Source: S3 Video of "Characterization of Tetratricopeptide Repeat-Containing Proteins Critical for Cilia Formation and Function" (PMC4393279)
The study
The authors look for TTC genes whose expression rises as cultured mouse tracheal cells become multiciliated, then inject zebrafish embryos with antisense morpholinos against individual genes and examine the embryos and their cilia.

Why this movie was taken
It is one of a set of high-speed recordings of cilia in the pronephric duct, one for a control embryo and one for each of several morphants. This one is a living ttc4 morphant (6 ng morpholino per embryo) at 60 hours post fertilization, treated with PTU to block pigmentation and with BDM, and embedded in agarose. Grey-scale single view, 63× oil objective, no fluorescent marker described. Anterior is to the left. The red line is drawn on by the authors and marks the cilium used for a kymograph. Captured at 200 frames per second (5 ms per frame), replayed at 30; the printed clock runs from 0 to 1050 ms. Scale bar 5 µm.

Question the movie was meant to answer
Do the pronephric cilia of a ttc4 morphant move, and if so, with what pattern, rate and coordination?

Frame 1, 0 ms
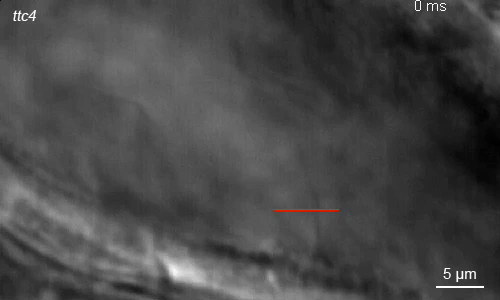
The pronephric duct is a tube of epithelium that carries filtrate from the glomerulus toward the cloaca. In zebrafish generally, its cells bear motile cilia, singly or in bundles on multiciliated cells, and dynein arms slide the axonemal doublets to bend them. At this age these cilia usually beat at a few tens of hertz, helping push fluid tailward, and when they fail the duct often dilates and cysts form.

This embryo has reduced Ttc4, whose relatives act as Hsp90/Hsp70 co-chaperones. A role in folding or assembling axonemal motors is therefore plausible, but that is a guess. The test is whether cilia still bend, how fast, and in step with their neighbours. BDM blocks muscle myosin rather than dynein, so it quiets the body without directly stopping cilia. At 5 ms per frame, a normal beat would be sampled several times per cycle.

For now, the duct seems to run obliquely, with a smooth grey lumen bordered by brighter, streaked tissue along its lower side. A faint, thin line rising from that border and crossing the authors' mark is probably the chosen cilium; others are barely resolved. A cilium is therefore likely present, but one instant cannot distinguish beating from paralysis, and without the control I cannot call the lumen dilated.

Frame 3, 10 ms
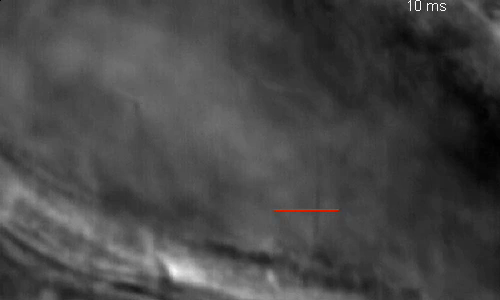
The marked cilium barely moves across its line in these 10 ms. Its shaft still crosses almost the same point, with a shift well under 1 µm, though it looks somewhat straighter and can be traced further into the lumen. That could be a small bend, or more of the shaft coming into focus. At the few tens of hertz expected of normal pronephric cilia, 10 ms would cover roughly a fifth to two fifths of a cycle. The cilium may therefore be slow or stiff, or merely pausing where its stroke reverses; one short interval cannot separate these.

Further anterior, a second thin line, probably another cilium, does change shape: a stretch that slanted tailward now stands more upright. The duct wall stays still, so the embryo's body is not carrying it. Dynein-driven bending is the likeliest cause, but passive deflection by fluid remains possible. Rate and coordination cannot be judged until a movement repeats.

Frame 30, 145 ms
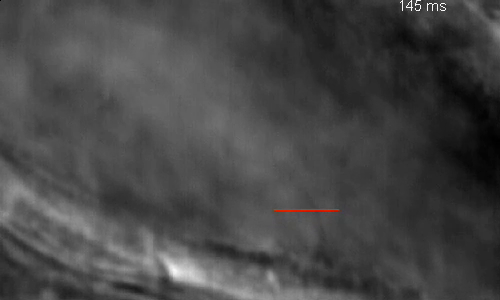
The ttc4-depleted duct still has motile cilia, and the marked one is not paralysed. Its shaft leans tailward at 30 ms, lies closer to the anterior end of the mark at 55 ms, leans tailward again at 100 ms and has swung back by 120 ms, while the duct wall stays still. A reversing swing like this points to dynein still sliding doublets, so the stillness in the first 10 ms was probably a stroke reversal, not stiffness.

The anterior cilium returns at 120 ms to the hooked shape it had at 10 ms. Recurring bends make passive deflection less likely there too, though coupling through the fluid remains possible. A third cilium, between them, appears and fades, probably by sweeping through focus.

The lower part of the marked shaft reaches its anterior limit at about 40 and 115 ms with one return between, so a beat takes about 75 ms, or 13 Hz. The anterior cilium makes a single back-and-forth swing in about 110 ms. One or two beats are too few to judge steadiness or coordination. Residual Ttc4 could also explain the preserved motility.

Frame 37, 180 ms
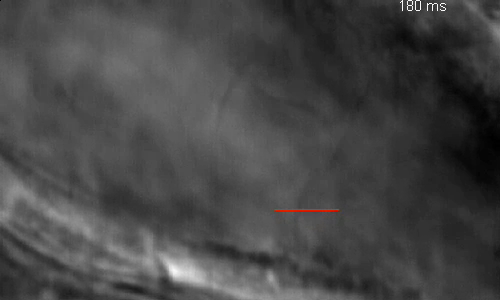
The marked cilium is still beating, and its cycle is slow. Its shaft is near the tailward end of the mark at 145 ms, still crosses the tailward half at 170 ms, and reaches the anterior half by 180 ms. The lower shaft turned back from its tailward limit at about 75 ms and again at about 150 ms, moving smoothly between the two, so no beat is hidden and the rate is roughly 13–14 Hz. That is below the usual few tens of hertz, but without the control, slowing cannot be pinned on Ttc4 loss; temperature or BDM could contribute.

The anterior cilium shows a hooked bend at 150 ms; by 170–180 ms its hooked part lies further anterior and changes little while the marked shaft swings, as expected if it is then at its own turning point. Mid-lumen, curved lines emerge by 170 ms and persist, probably other long cilia entering focus. These cilia are not in simple unison, but a phase offset could equally be an orderly metachronal wave, so lost coordination remains unproven.

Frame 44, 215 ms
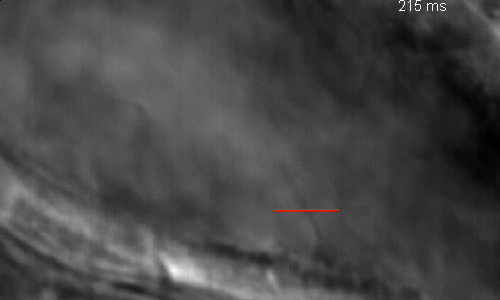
The marked cilium is bending as a travelling wave rather than swinging as a stiff rod. At 180–190 ms its outer shaft leans tailward. By 200–205 ms it stands more upright near the anterior end of the mark, and by 210–215 ms the lower shaft has shifted tailward while the outer part leans anteriorly. A base moving ahead of its tip is what dynein-driven bends spreading outward along an axoneme would produce, though part of the change could be the shaft tilting through focus. Anterior positions near 55, 120 and now about 200 ms lend support to a cycle of roughly 65–80 ms, so slow but active beating fits better than paralysis.

The mid-lumen lines are moving cilia too: after 185 ms one of them curls and sweeps anteriorly within about 20 ms before fading. The anterior cilium sharpens into its hook again from 205 ms, about 110 ms after it last did so. It and the marked cilium have different shapes at once, but their phase relation is still unmeasured.

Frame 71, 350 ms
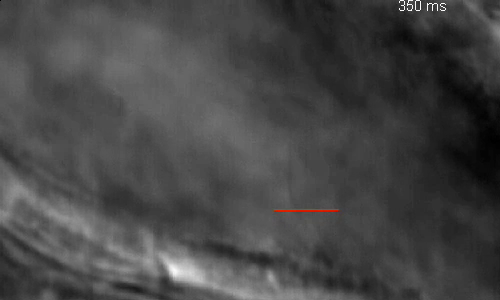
The two cilia now look as though they keep different time. The anterior cilium repeats a two-step stroke: it is hooked at 215 ms and reduced to a short segment slightly further anterior at 240 ms, then hooked again at 330 ms and short again at 350 ms. It makes one swing away and back between the two hooks, so it has its own dynein-driven beat of 110–115 ms, near 9 Hz.

The marked shaft is anterior at 280 and 350 ms, extending the series of roughly 65–80 ms cycles, about 13–14 Hz. Its pose differs between the two hooked moments, curving anteriorly at 215 ms but leaning tailward at 330 ms. A metachronal wave needs a shared rhythm and a stable offset, so this weakens that explanation without ruling it out over so few beats. Ttc4 loss might slow or desynchronise the beat, but only the control can show that.

Another shaft, just tailward of the marked one, comes into view about every 50 ms, near 225, 270 and 320 ms. It is probably a neighbouring cilium beating faster, at about 20 Hz, so even adjacent cilia do not share a rate.

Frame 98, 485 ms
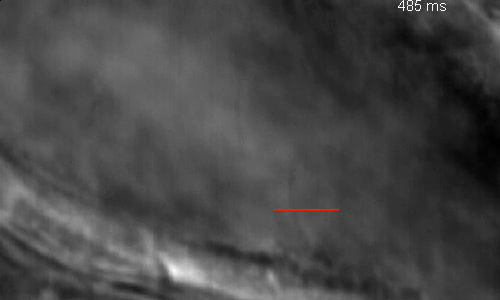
The marked cilium keeps a regular beat. Its shaft stands anteriorly at 350, 420 and 485 ms and leans tailward at 395 and 460 ms, giving a cycle of about 70 ms, or 14 Hz. Around 440 ms its lower part is simply at the tailward end of the stroke, and no extra swing is hidden there.

The anterior cilium runs through a longer sequence: a small hook at 350 ms, short segments progressively further anterior by 370–395 ms, a long slope at 420 ms, an arch reaching tailward at 440 ms, the hook again at 460 ms and the short segment by 485 ms. Because the intermediate poses differ and follow one another smoothly, this is one complete 110–115 ms beat.

The anterior cilium's hook meets an anterior marked shaft at 350 ms but a tailward one at 460 ms, so the offset changes, as expected of independent oscillators rather than a steady metachronal wave. Probably both axonemes retain working dynein, while rate control or hydrodynamic coupling differs; Ttc4's role remains untested without the control.

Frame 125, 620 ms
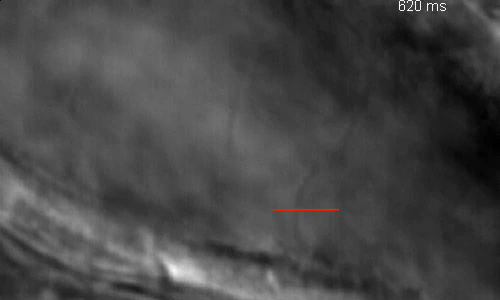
The marked cilium still beats, about every 70–75 ms, near 14 Hz, and now shows the wave's order more clearly. At 510 ms its lower shaft is already tailward while the outer part bends anteriorly. At 530 ms it is a nearly straight tailward lean, and by 550 ms the lower shaft has swung anteriorly while the outer part still points tailward. The first pose returns at about 575–580 ms and the last at 620 ms. A base that leads its tip in both directions fits dynein-driven bends travelling outward: the anterior swing reaches a point 5–6 µm further out roughly 20 ms after it peaks low on the shaft.

The anterior cilium repeats its slower sequence: a long slope reaches tailward at 550 ms, it hooks at 575 ms and shortens further anterior by 600–620 ms, again 110–115 ms after the matching poses. This hook meets an anteriorly bent marked shaft, unlike the tailward one at 460 ms, so the two are not beating one-to-one. Probably each axoneme sets its own rhythm; whether Ttc4 loss causes the mismatch needs the control.

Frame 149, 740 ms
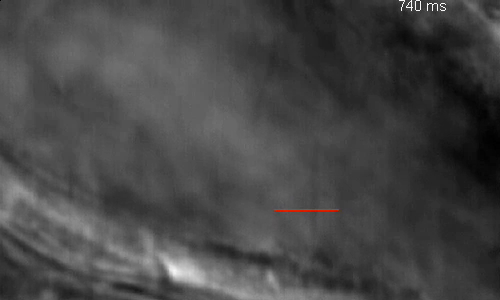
The marked cilium breaks its regular beat, while the anterior one carries on. Its lower shaft is anterior at about 625 ms and reaches the tailward side by 650 ms, then stays almost still there until about 680 ms instead of reversing at once. The outer shaft keeps swinging into a long tailward lean by 680–690 ms, so the bend already launched still travels to the tip. The next anterior stroke is feeble: low on the shaft it moves only about 0.7 µm by 700–705 ms, against the usual 2–3 µm, and falls back by 725 ms, while the outer part shows just a slight check and stands nearly upright by 740 ms. The shaft stays sharp, so loss of focus does not explain this. The feeble stroke peaks 75–80 ms after the last full one, about one normal cycle, so the timing seems to have run on while the bend failed to develop. Dyneins on one side may briefly not have switched fully, or a neighbouring cilium may have touched or pushed the shaft; the movie cannot say which.

The anterior cilium again makes a long tailward-reaching slope at 660 ms, about 110 ms after the last, then hooks at 700 ms and shortens further anteriorly by 720–740 ms. Its steadiness shows that whatever interrupted the marked cilium was local, not a pause of the whole duct.

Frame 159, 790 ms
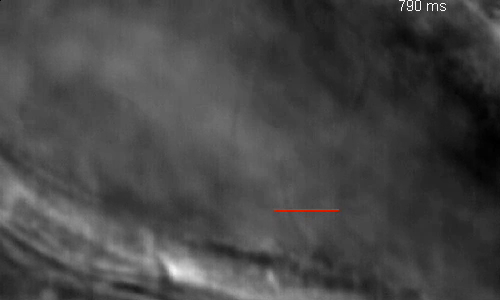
The marked cilium regains its full stroke. From the tailward side at about 725 ms, its lower shaft takes some 55 ms to reach its anterior limit near 780 ms, rather slower than the usual 40–45 ms, with the outer part still pointing tailward at 765 ms. By 790 ms the lower part is moving tailward again beneath an anteriorly bent outer part, the normal base-first order. Full anterior strokes at 625 and 780 ms are 155 ms apart, close to two ordinary cycles. The axoneme therefore lost one effective stroke without clearly losing its timing, as a brief fault in bend formation might do.

The anterior cilium forms its long slope at 765 ms, about 105 ms after the last, arches by 775–780 ms and draws back into its hook by 790 ms. That slope meets the same marked pose as at 550 ms, so two anterior beats span about three marked ones if the feeble one is counted. A near 3:2 ratio explains why the offset alternates. It could be chance between independent dynein-driven oscillators, or weak fluid coupling; neither is a one-to-one metachronal wave.

Deeper in the lumen, curved lines flatten and shift from 750 to 780 ms, probably other motile cilia.

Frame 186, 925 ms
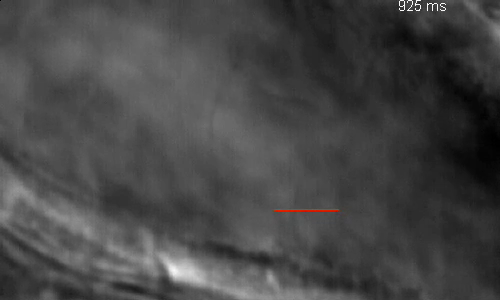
The marked cilium settles back into regular, full-sized beats after its interruption. From the 790 ms pose, its lower shaft curves near the tailward end of the mark at 810 ms and the whole shaft straightens into a long, nearly upright line by 835 ms. The three poses recur at about 860, 880 and 900 ms, 65–70 ms later. The straight shaft leans further tailward at 900 ms than at 835 ms, which could be beat-to-beat variation or slightly different sampling of the stroke. By 925 ms the lower shaft is again at its anterior limit, as it was near 780 and 850 ms, so the beat is about 14 Hz, the rate it had before. A fault that clears within a beat or two suggests an axoneme whose motors still work.

The anterior cilium arches again at 880 ms, about 105–110 ms after its last arch, now meeting a different marked pose. That fits the near 3:2 alternation, but one further match cannot separate weak coupling from chance.

Deeper in the lumen, a long curved shaft curls and sweeps anteriorly at about 850–860 ms, some 80–85 ms after a similar sweep near 770 ms. It is probably another motile cilium, beating near 12 Hz. Motility thus persists despite Ttc4 knockdown, perhaps aided by residual protein.

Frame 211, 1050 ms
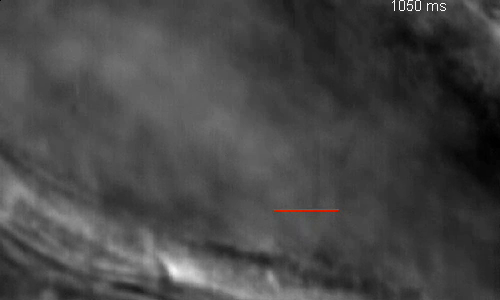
The ttc4-depleted duct ends the recording with its cilia still bending rhythmically, each at its own rate. The marked axoneme makes a long tailward lean at 990 ms, reaches its anterior limit low on the shaft at about 1005 ms, curves its lower shaft below the mark's tailward end by 1030 ms and stands nearly upright at 1050 ms. The last two poses match those at 810 and 835 ms, three beats earlier, so the cycle averages about 72 ms, or 14 Hz.

The anterior cilium arches at 990 ms, 110 ms after its last arch, then hooks by 1010 ms and shortens anteriorly by 1030–1050 ms. Its beat is therefore near 9 Hz. Across nine of its beats it has met the marked cilium at two poses about half a cycle apart, in turn, so the ratio has stayed close to 3:2; one second is too short to call that locking. A deeper curved shaft sweeps again near 935 and 1015 ms, at about 12 Hz.

Dynein function is therefore preserved, but the beat is slow: in the authors' control embryo a bundle of pronephric cilia beats steadily near 38 Hz. Here neighbours run at different rates. Reduced Ttc4 could alter rate or coupling, but one embryo of each kind, and single cilia against a bundle, leave that unproven.

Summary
The pronephric duct is an epithelial tube whose motile cilia, in zebrafish generally, drive filtrate toward the cloaca (PMC9844391). Each bends when axonemal dyneins slide its microtubule doublets. In this ttc4-depleted embryo, the marked cilium barely moved in the first 10 ms, while reversing its stroke, but swung anteriorly and back and was anterior again by 120 ms. Its lower shaft moved ahead of its outer part, by roughly 20 ms over 5–6 µm, as expected of a bend travelling from base to tip. Its beat took about 70–80 ms, near 13.5 Hz, until about 650 ms. The lower shaft then stayed tailward for some 30 ms and made one feeble stroke, about 0.7 µm instead of 2–3 µm, at 700–705 ms; full strokes returned by 780 ms. An anterior cilium repeated a hook, shortening, long slope and arch every 110 ms, or 9 Hz, without interruption. A neighbour just tailward of the marked cilium beat near 21 Hz and a deeper one near 12 Hz. The duct wall stayed still, so body movement did not produce these swings. Dynein-driven motility therefore persists despite the knockdown, perhaps supported by residual Ttc4.

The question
Cilia clearly move: the marked one makes about 14 strokes in the recording, 13 of them full. The pattern is a repeating base-to-tip bend, best shown at 510–550 ms, with one interruption at 650–725 ms. The rate is about 13.5 Hz in the marked cilium and 9, 12 and 21 Hz in three others. The authors' control recording shows a cilia bundle waving steadily near 38 Hz, so all four are slower. Coordination between them is poor in that they share no common rate, whereas the control's bundles beat at one rate. Cilia here also stand singly across a lumen over 20 µm wide, while the control's beating is confined to a band about 5 µm wide, which fits a dilated duct. Other morphants in the series are also irregular, so the change may not be specific to Ttc4; one embryo of each kind cannot decide.

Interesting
1. The marked cilium lost one stroke but not its timing: full anterior strokes at 625 and 780 ms are about two cycles apart, with the feeble one between. A brief failure of dynein switching could do this, as could contact with or flow from the faster neighbour. Confidence is high that it happened, low in any cause. Longer recordings would show how often strokes fail in control, morphant and rescued embryos, and whether failures follow contact.

2. The marked and anterior cilia run near 3:2, and over nine anterior beats their offset alternates between two values. This could reflect weak fluid coupling or chance between independent oscillators. Confidence is high for the ratio, low for coupling. Longer recordings could test phase locking, with added viscosity altering any coupling.

3. The cilia keep a base-to-tip bend but beat slowly and at different rates. Motor content may be affected more than bend formation: in zebrafish lacking the dynein-assembly factor Pih1d1, Kupffer's vesicle cilia nearly all move but rotate more slowly (PMC6008050). Cell type, a wider lumen, temperature or BDM, which can inhibit mitochondrial respiration (PMC4760411), could also contribute. Confidence in the slowing is moderate, in the cause low. Temperature-matched recordings with and without BDM, plus staining and electron microscopy of dynein arms, would test this.

